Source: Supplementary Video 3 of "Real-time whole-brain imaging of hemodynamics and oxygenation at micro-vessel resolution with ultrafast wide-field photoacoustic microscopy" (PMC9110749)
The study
The authors build a fast, label-free photoacoustic microscope (two-wavelength laser excitation, rotating polygon scanner, deep-learning upsampling) and test it on blood vessels of the living mouse cortex under several challenges.

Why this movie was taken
It is a close-up of one cortical region during the systemic hypoxia test. A C57BL/6 mouse under isoflurane, with a cranial window, breathes 21% oxygen (normoxia) for a baseline of about 6 min, then 3% oxygen (hypoxia) for 2 min; the normoxia-hypoxia cycle is done three times. Signal comes from haemoglobin in blood. Left panel: photoacoustic image of the vasculature at 532 nm (grey). Right panel: the same area coloured by haemoglobin oxygen saturation (sO2), calculated from 532 and 558 nm; no colour bar is visible in the first and last frames. The printed clock runs from 0.1 to 29.8 min, about 0.1 min per distinct image (many frames are duplicates). Scale bar 100 µm.

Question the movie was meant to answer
Do blood oxygenation and vessel width change when inspired oxygen is altered, in which vessels, and with what time course?

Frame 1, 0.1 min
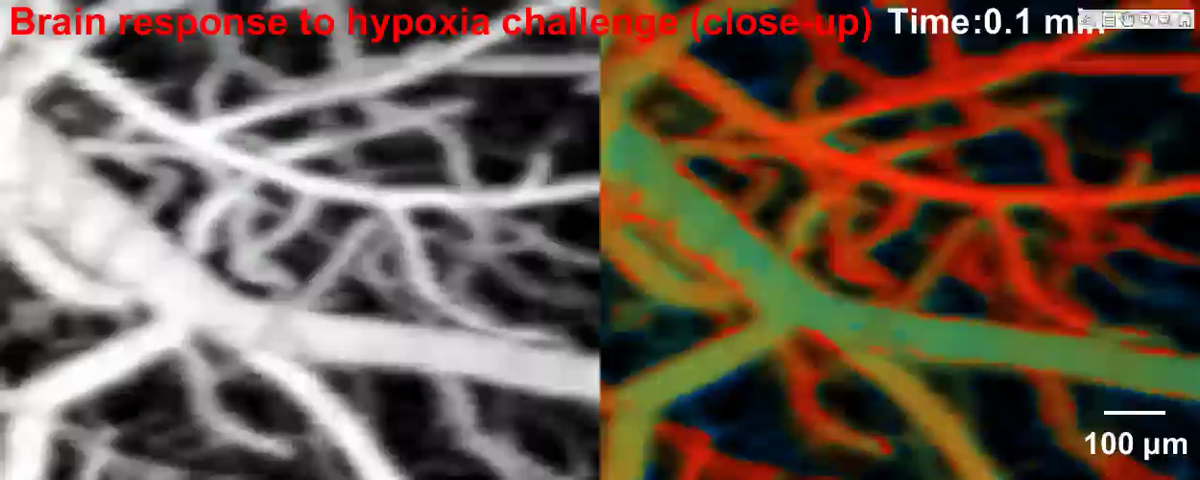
The cortex here is breathing 21% oxygen, and its surface circulation keeps a clear split between oxygen supply and drainage. A slender pial artery, roughly 30-40 µm wide, sends side branches over the brain surface. A trunk vein more than twice as wide collects several converging tributaries. Red cells arrive with haemoglobin nearly saturated, unload oxygen to neurons and glia as they pass through arterioles and capillaries, and return partly deoxygenated. The sO2 map shows this: the artery and its branches sit in one uniform class, which I read as high saturation, while the trunk vein sits in a clearly lower one. Some tributaries are intermediate, probably because they drain tissue that extracts less oxygen. The thin high-sO2 rim on the vein is probably an edge error in the two-wavelength calculation.

Dropping inspired oxygen to 3% should desaturate arterial blood at the lungs, so supply and drainage should both fall. In other work, hypoxia relaxes arteriolar smooth muscle through signals such as adenosine, nitric oxide and K⁺ channel opening, raising flow, although isoflurane already dilates these vessels and severe hypoxia can lower blood pressure. This frame therefore sets the reference for saturation and width; one time point cannot show whether either is stable.

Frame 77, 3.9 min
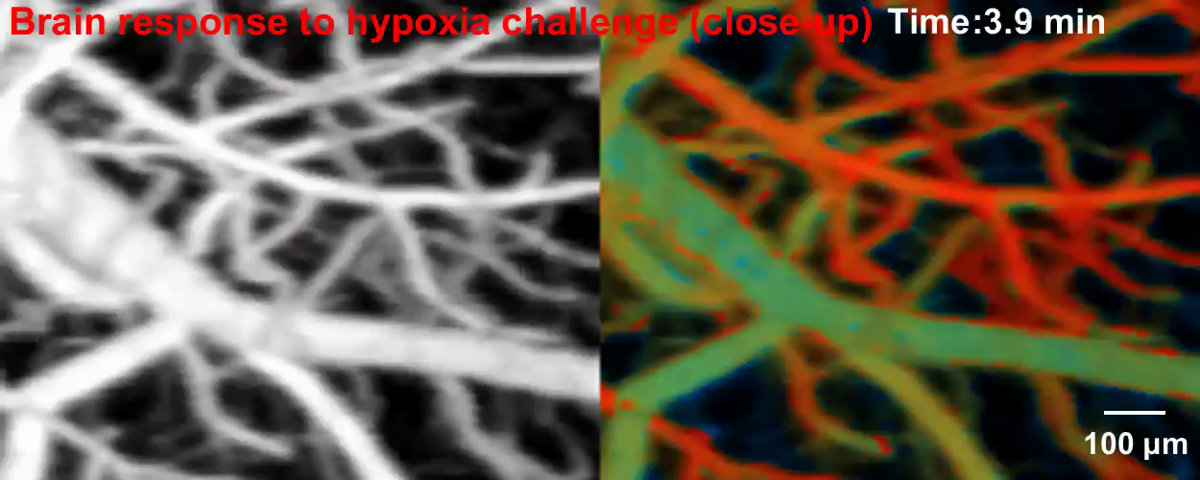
The cortex is still breathing 21% oxygen and stays in a near-steady state: arterial delivery, tissue oxygen use and venous drainage appear balanced. The pial artery and its branches keep the high sO2 class, the trunk vein keeps the low one, and its tributaries stay between them. Neither artery nor vein visibly changes width, so arteriolar tone shows no drift at this resolution under isoflurane.

Saturation does waver. Artery and veins read slightly higher early on, dip near 2 min, partly recover, and now read slightly lower again. Because supply and drainage shift together and the dip reverses, I do not take this as a response or the start of hypoxia. Small swings in breathing or arterial oxygen could cause it, but so could pulse-energy drift between the two wavelengths, and the map cannot separate these. A real hypoxic fall must therefore exceed this wavering and persist.

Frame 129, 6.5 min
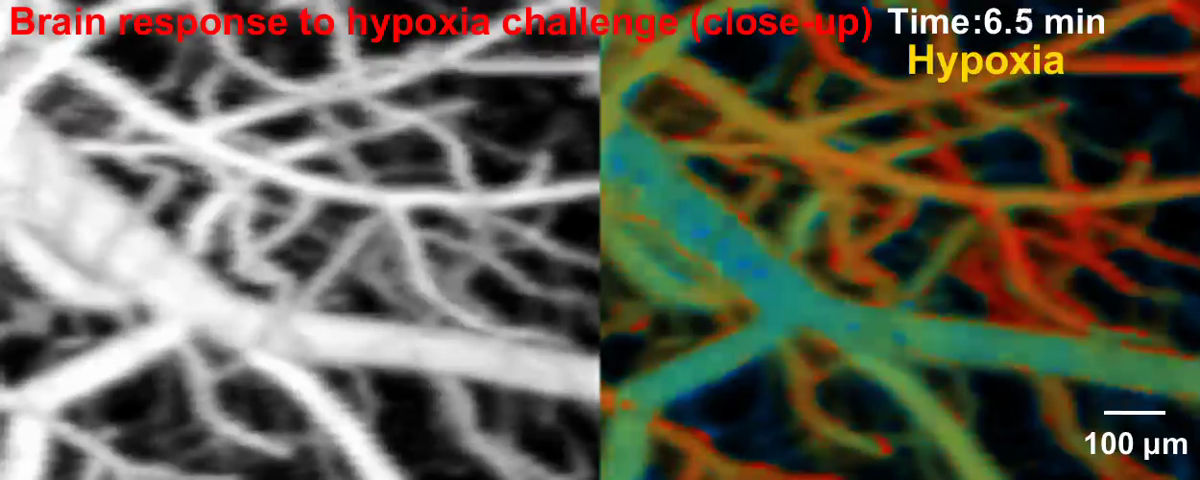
Low inspired oxygen has now reached the cortex: with less oxygen loaded at the lungs, arterial blood arrives desaturated and venous blood leaves poorer still. The baseline kept wavering, with artery and vein briefly higher near 4.3 min, and at 6.0 min both were still in their usual range. After the hypoxia label appears at about 6.1 min, saturation first rises: near 6.3 min the artery and trunk vein reach about the top of their baseline range together. A deeper breath of gas still rich in oxygen could do this, as could wavering. Then, roughly 20 s after the label, both fall. By 6.5 min the pial artery has dropped to an intermediate class and the trunk vein and its tributaries are lower than at any earlier point. This exceeds the baseline wavering, though its persistence is still untested. The artery-vein gap remains, so tissue is still extracting oxygen.

Some fine branches still read higher than the artery feeding them. Blood cannot gain oxygen downstream, so this probably reflects less reliable sO2 estimates in small vessels.

Artery and veins stay within about 1% of their baseline width, so the saturation fall begins before any dilation.

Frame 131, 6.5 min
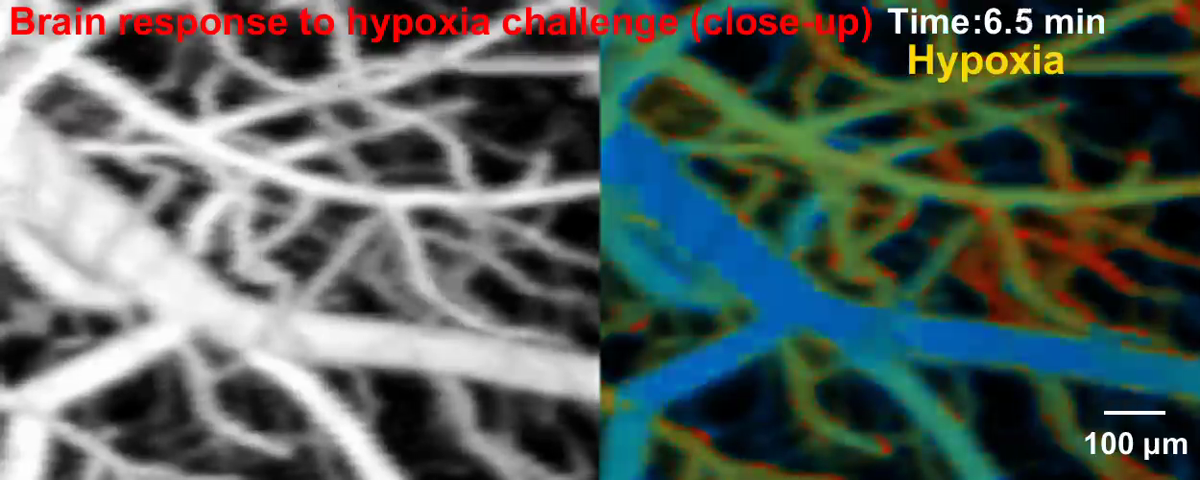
The blood reaching this cortex is still losing oxygen, and quickly. Within one tick of the clock (about 6 s), the pial artery falls through successive sO2 classes to about where a venous tributary stood at the start of the interval. The trunk vein moves from a patchy low class to a nearly uniform lowest one, and its tributaries follow.

Deeper deoxygenation in the same direction strengthens the case for true hypoxia over baseline wavering. Probably each 3% breath washes more oxygen from the lungs, taking arterial haemoglobin onto the steep part of its dissociation curve, where small drops in oxygen pressure cost much saturation. Blood typically crosses cortical capillaries in about a second, so artery and vein would be expected to fall together, as here. Their gap persists, so tissue still extracts oxygen.

Vessel widths and the 532 nm signal, which is nearly insensitive to saturation, do not visibly change. Desaturation therefore precedes any resolvable dilation or rise in blood volume.

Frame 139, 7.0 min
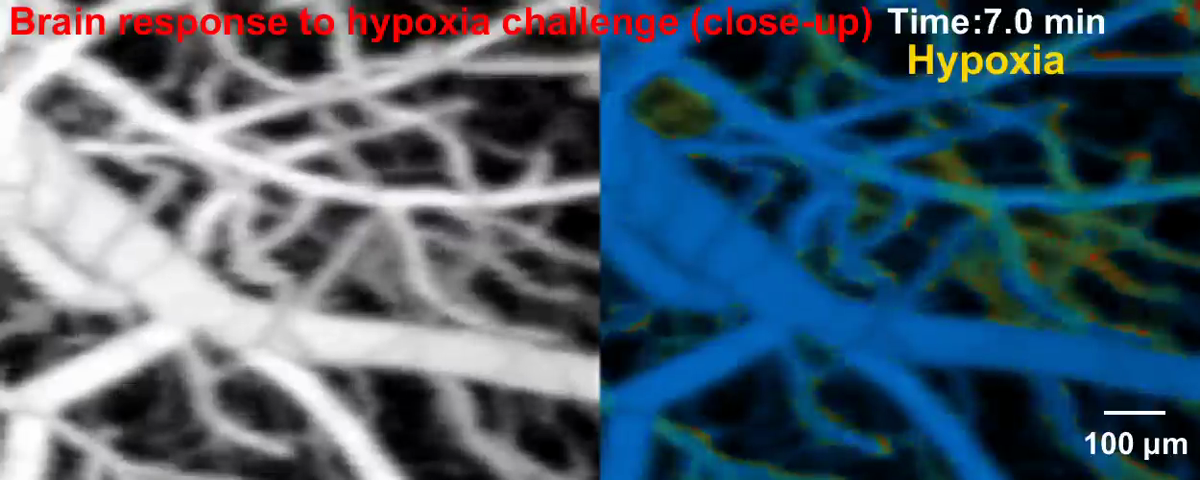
Arterial blood is now so poor in oxygen that the map no longer separates supply from drainage, and the vessels have begun to dilate. The pial artery keeps falling steeply until about 6.7 min. Its broad upstream part enters the vein's lowest class by about 6.8 min, then changes little, while tributaries and many fine branches follow. The loss of the artery-vein gap does not mean extraction has stopped: the vein was already at the bottom of the displayed range, so any further venous fall would be hidden. The plateau could be a new lung-blood balance or simply this floor.

The thinner distal artery and its branches still read slightly higher; a transit delay would probably have passed, so estimate bias is more likely.

From about 6.6-6.7 min the pial artery becomes roughly 6-9% wider (about 2-4 µm) and the trunk vein and tributaries about 4-5% wider. The change is subtle to the eye, but vessel edges stay sharp, so it is not blur. It follows the saturation fall by seconds. In other work, adenosine and ATP-sensitive K⁺ channels carry much of the hypoxic relaxation of cerebral vessels (PMC12013793); the veins probably widen passively as flow or venous pressure rises, but neither is measured. The trunk's mean 532 nm signal stays the same.

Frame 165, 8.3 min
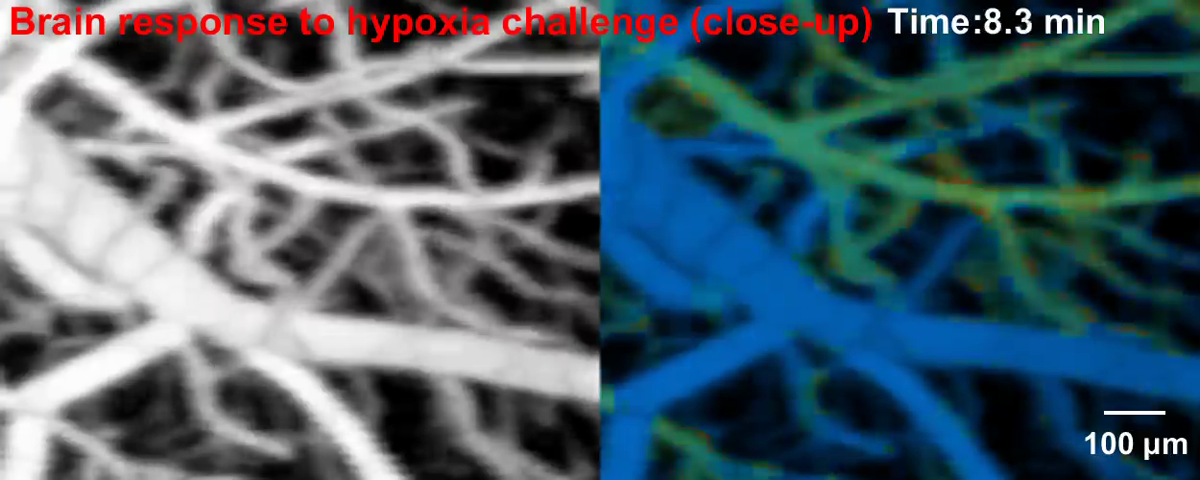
Arterial blood is now reloading with oxygen, while the veins have barely followed. Hypoxia first deepened: after a brief partial arterial rise near 7.2 min, perhaps a deeper breath or estimate noise, artery and branches sank to the floor of the map by about 7.6 min. The hypoxia label is gone by 8.1 min, yet arterial saturation is still at that floor; by 8.3 min it has jumped to an intermediate class. Restored lung oxygen probably carries haemoglobin back up the steep part of its dissociation curve.

The pial artery and several curling branches rise together, while the trunk vein and its main tributaries stay lowest, so supply and drainage separate again. Oxygen-depleted tissue may be extracting much of the new oxygen, but a venous rise below the floor would be hidden.

The vessels hold their dilation through the whole plateau, the artery about 7% and the veins about 4-5% above baseline. They begin to narrow near 8.2-8.3 min, as arterial oxygen returns, which suggests that the relaxing signal depends on continuing oxygen lack.

The earlier arterial plateau was not a stable balance. The distal artery's higher reading disappears at the floor, where clipping could hide a fixed bias.

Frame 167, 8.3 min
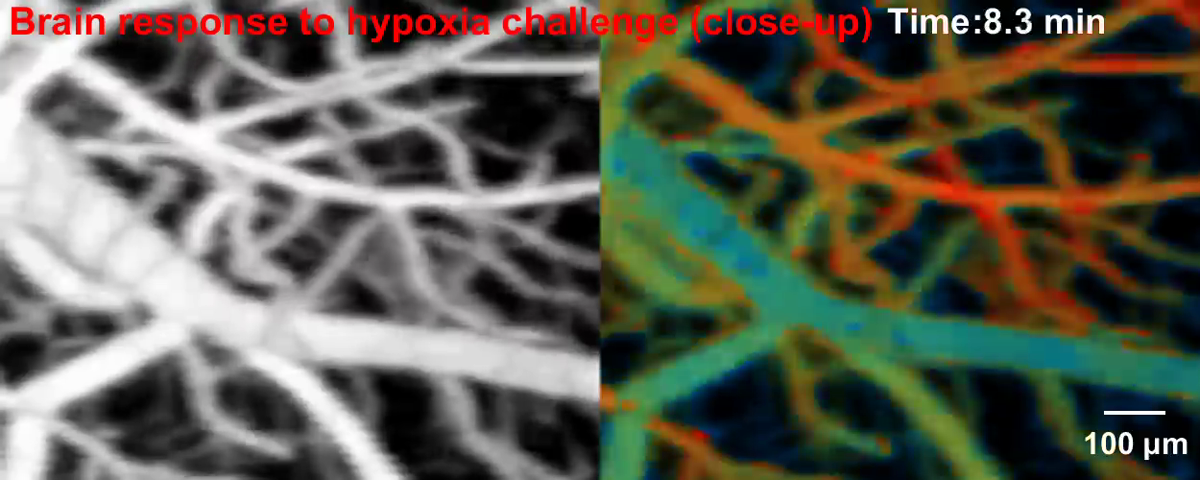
Reoxygenated blood has now passed through the cortical tissue and reached the veins. The pial artery climbs first, moving from the intermediate class to a high one within the same clock tick (about 6 s). Several venous tributaries lift off the floor next while the trunk vein stays there, and then the trunk rises too, patchily, to a low-intermediate class.

This order fits capillary transit followed by mixing in the trunk, although the lowest-saturation vessel would also be the last to emerge from a clipped range. The quick venous rise suggests depleted tissue does not absorb all the new oxygen for long.

The artery narrows from about 4% to 1% above baseline width, and the veins from about 3% to within 1%, in the same few seconds as the reloading. The dilation therefore ends almost as fast as it began, as expected if smooth muscle regains tone once oxygen returns; the veins probably recoil passively. Flow raised during hypoxia may still be lowering fractional extraction, but flow is not measured. A clear artery-vein gap remains.

The distal artery and its branches again read higher than the upstream part, consistent with a fixed bias that the floor had hidden.

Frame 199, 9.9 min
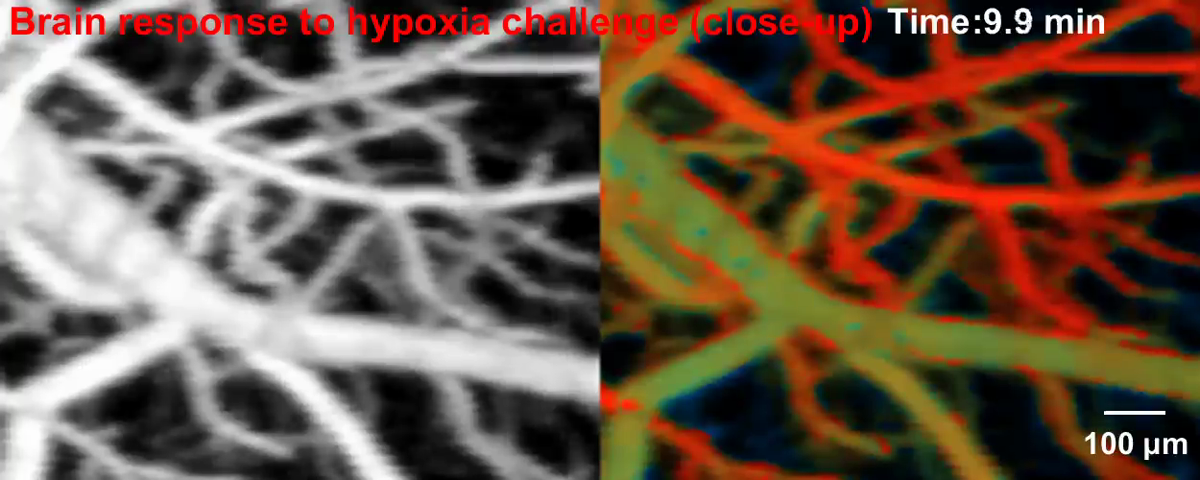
The cortical circulation has restored its oxygen gradient, and blood now leaves the tissue far better oxygenated than at 8.3 min. Most of the venous recovery is quick: the trunk vein climbs from low-intermediate towards a mid-range class by about 8.6 min and a little further by 8.9 min, while the pial artery nears the top of the map. The trunk stalls or dips slightly around 9.2 min. Artery, trunk and a slender branch, probably a venule draining into the trunk, then rise together near 9.6 min, dip briefly at 9.8 min and rise again by 9.9 min. The slender venule lagged well behind at 8.3-8.6 min, so the tissue it drains may refill more slowly.

The early rise fits refilling of depleted tissue, after which extraction settles. The late joint swings resemble the baseline wavering, so changes in breathing or laser-energy drift could both explain them. Lingering high flow after hypoxia could also raise venous saturation, but flow is unmeasured.

The persistent artery-vein gap shows continuing extraction. The artery and veins are back at baseline width by about 8.4 min and then drift at most 2-3% below it, little more than normoxic variation, so oxygenation keeps recovering after the dilation has ended.

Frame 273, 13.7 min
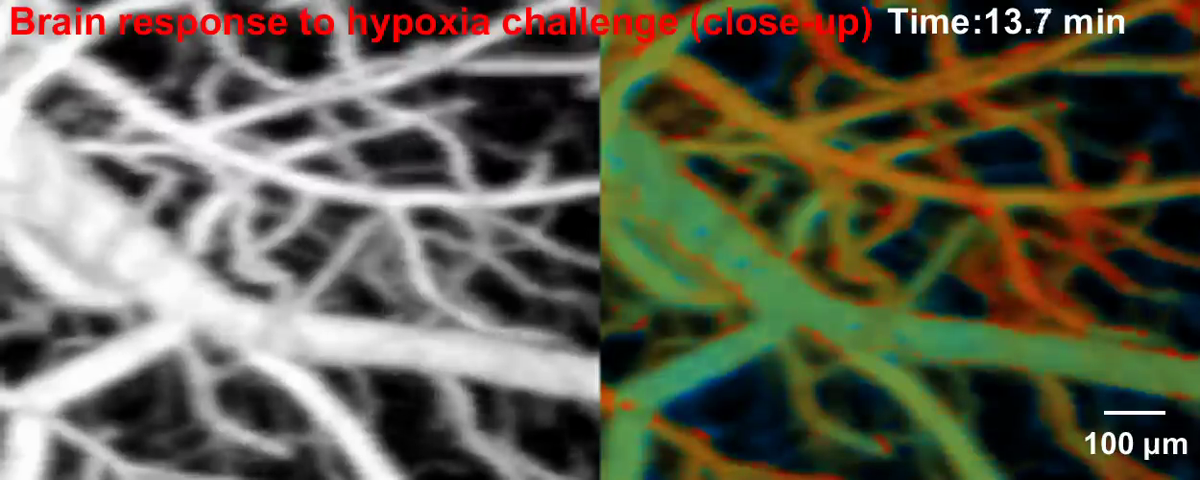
Breathing 21% oxygen, the cortex keeps its supply-drainage gap, but overall saturation wavers instead of settling at the 9.9 min level. The pial artery and trunk vein decline together to about 11.8 min, rebound by 12.4 min, then fall again to their lowest point of this interval at 13.7 min. The slender branch joining the trunk follows the same course, supporting its identity as a venule.

The artery's participation argues against changed tissue extraction or fading hyperaemia as the sole cause, since these should act mainly on venous saturation. Shallower or slower breathing under isoflurane could lower arterial oxygen, and steady extraction would then carry the veins down with it; laser-energy drift would look similar. The rebound weakens the idea that 9.9 min marked a final stage of recovery.

The last dip has no hypoxia label and is much shallower than the first hypoxic fall, so I do not read it as a second challenge yet. No vessel visibly changes width.

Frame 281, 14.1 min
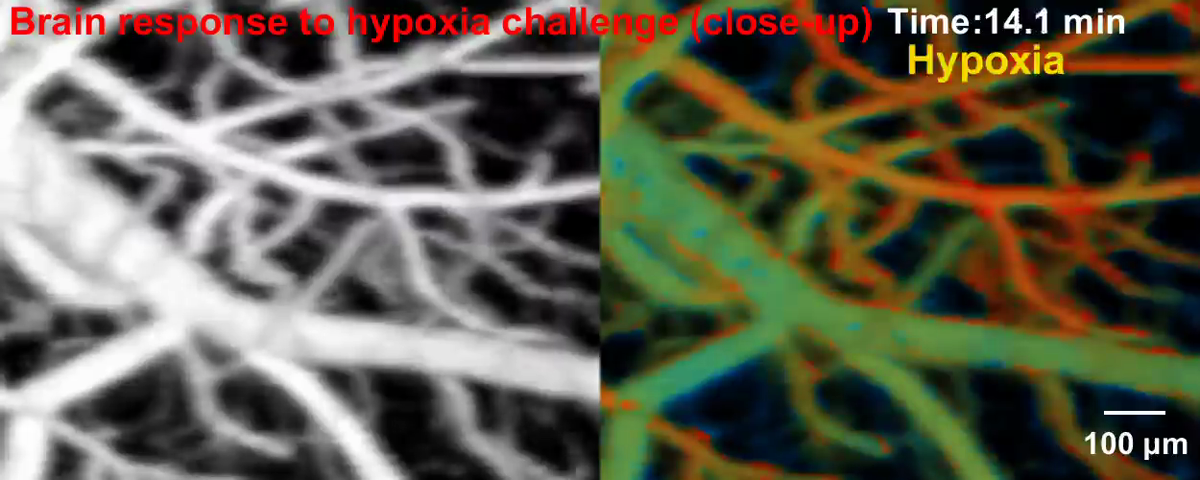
Low-oxygen gas is now marked as switched on, but the blood reaching this cortex has not yet lost oxygen. The pial artery and trunk vein sink slightly further to about 13.8 min, then rise together by 14.0 min. Under the new hypoxia label at 14.1 min, the artery is still at or above its 13.7 min class, and the venous gap remains. The reversal confirms that the earlier dip was baseline wavering, not an early second challenge.

Arterial oxygen probably lags because the new gas must first clear the tubing and wash out the lungs, while haemoglobin stays well loaded on the flat upper part of its dissociation curve. Lung-to-brain transit in a mouse should add only a second or two. A similar lag followed the end of the first challenge, when arterial blood stayed at the floor after the label vanished.

No vessel visibly changes width, so this frame provides a pre-fall reference for the second challenge.

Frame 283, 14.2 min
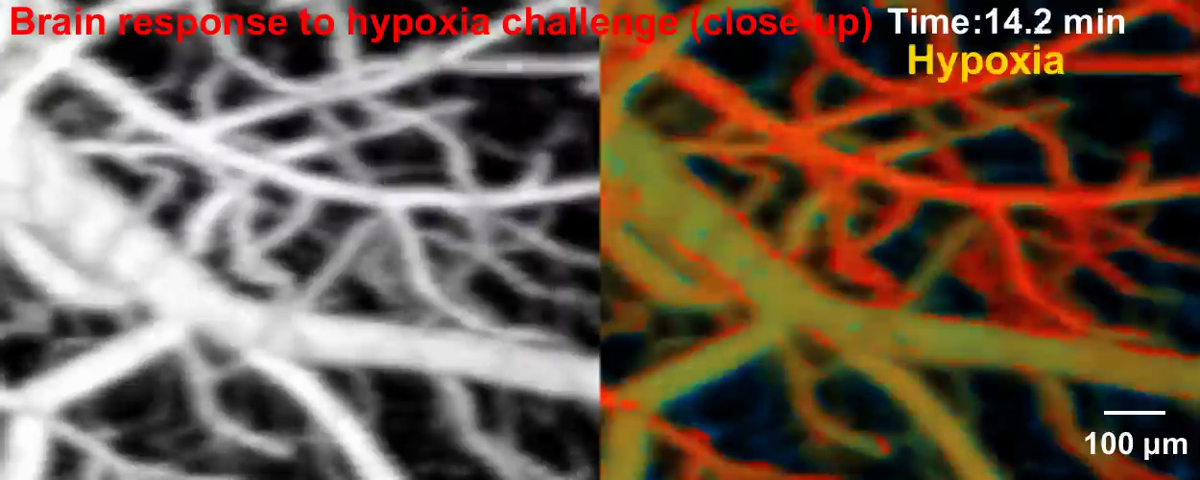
The blood reaching this cortex becomes more saturated, not less, although low-oxygen gas is marked as on. Within about one clock tick (6 s), the pial artery and its branches climb to the top sO2 class, the trunk vein and tributaries rise to a mid-range class, and the slender venule follows. Artery and vein rise in step and their gap persists, so tissue is still extracting oxygen.

Washout lag can explain why saturation has not fallen, but not why it rises. A joint rise also came just after the first hypoxia label, near 6.3 min, so this may be part of the response to the gas switch and not chance. A deeper breath of gas still rich in oxygen could lift arterial saturation if isoflurane had depressed breathing, with veins following after a capillary transit of about a second. Carotid-body drive is less likely, as it should need arterial oxygen to fall first. Drift between the two laser wavelengths would also shift every vessel together, but would have no reason to follow the gas switch twice.

No vessel widens beyond its normoxic range, so there is no sign that dilation drives the rise. My 14.1 min reference was premature; this higher state is the better pre-fall reference so far.

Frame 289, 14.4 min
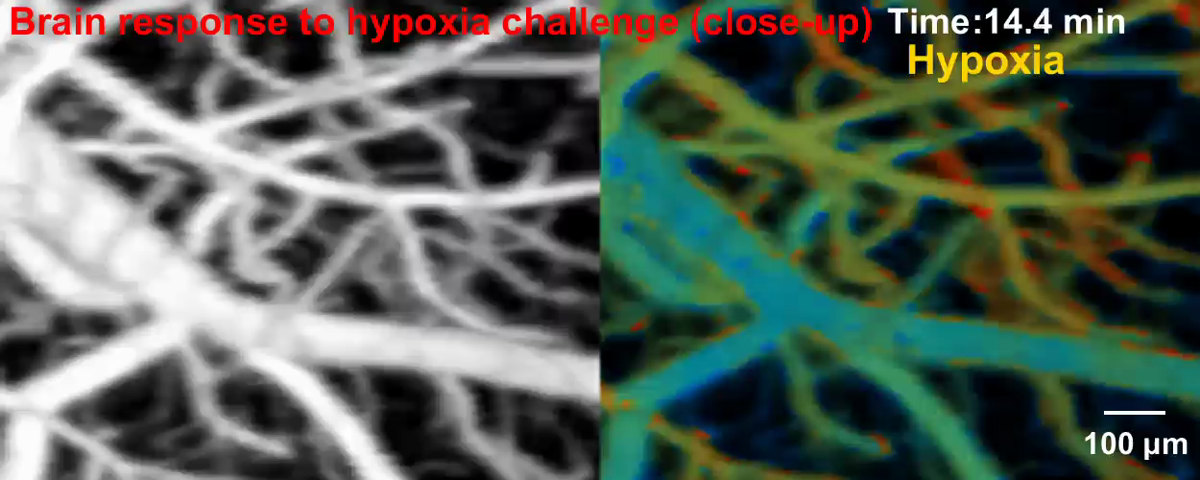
The second challenge has now reached the cortex: after the washout lag, arterial blood arrives desaturated and the veins fall with it. Artery and vein hold the high 14.2 min state into 14.3 min, begin to slip, then drop steeply by 14.4 min. The pial artery ends near the class the trunk vein held at 14.2 min, while the trunk falls to a low class and the slender venule sinks too. This hold, then an accelerating fall, fits lung oxygen first sliding along the flat shoulder of the dissociation curve, then reaching its steep part.

The fall trails the label by roughly 20 s, similar to the first challenge, and its repetition under low oxygen makes laser drift an unlikely main cause. The brief rise at 14.2 min therefore only delayed or masked the onset.

The artery-vein gap persists, so tissue still extracts oxygen. Some fine branches again read above the artery, probably estimate bias.

Dilation is just starting: between 14.3 and 14.4 min the pial artery widens by about 3-5% and the veins by 1-2%, within seconds of the saturation drop. The gain is small against normoxic variation, but it matches the first challenge.

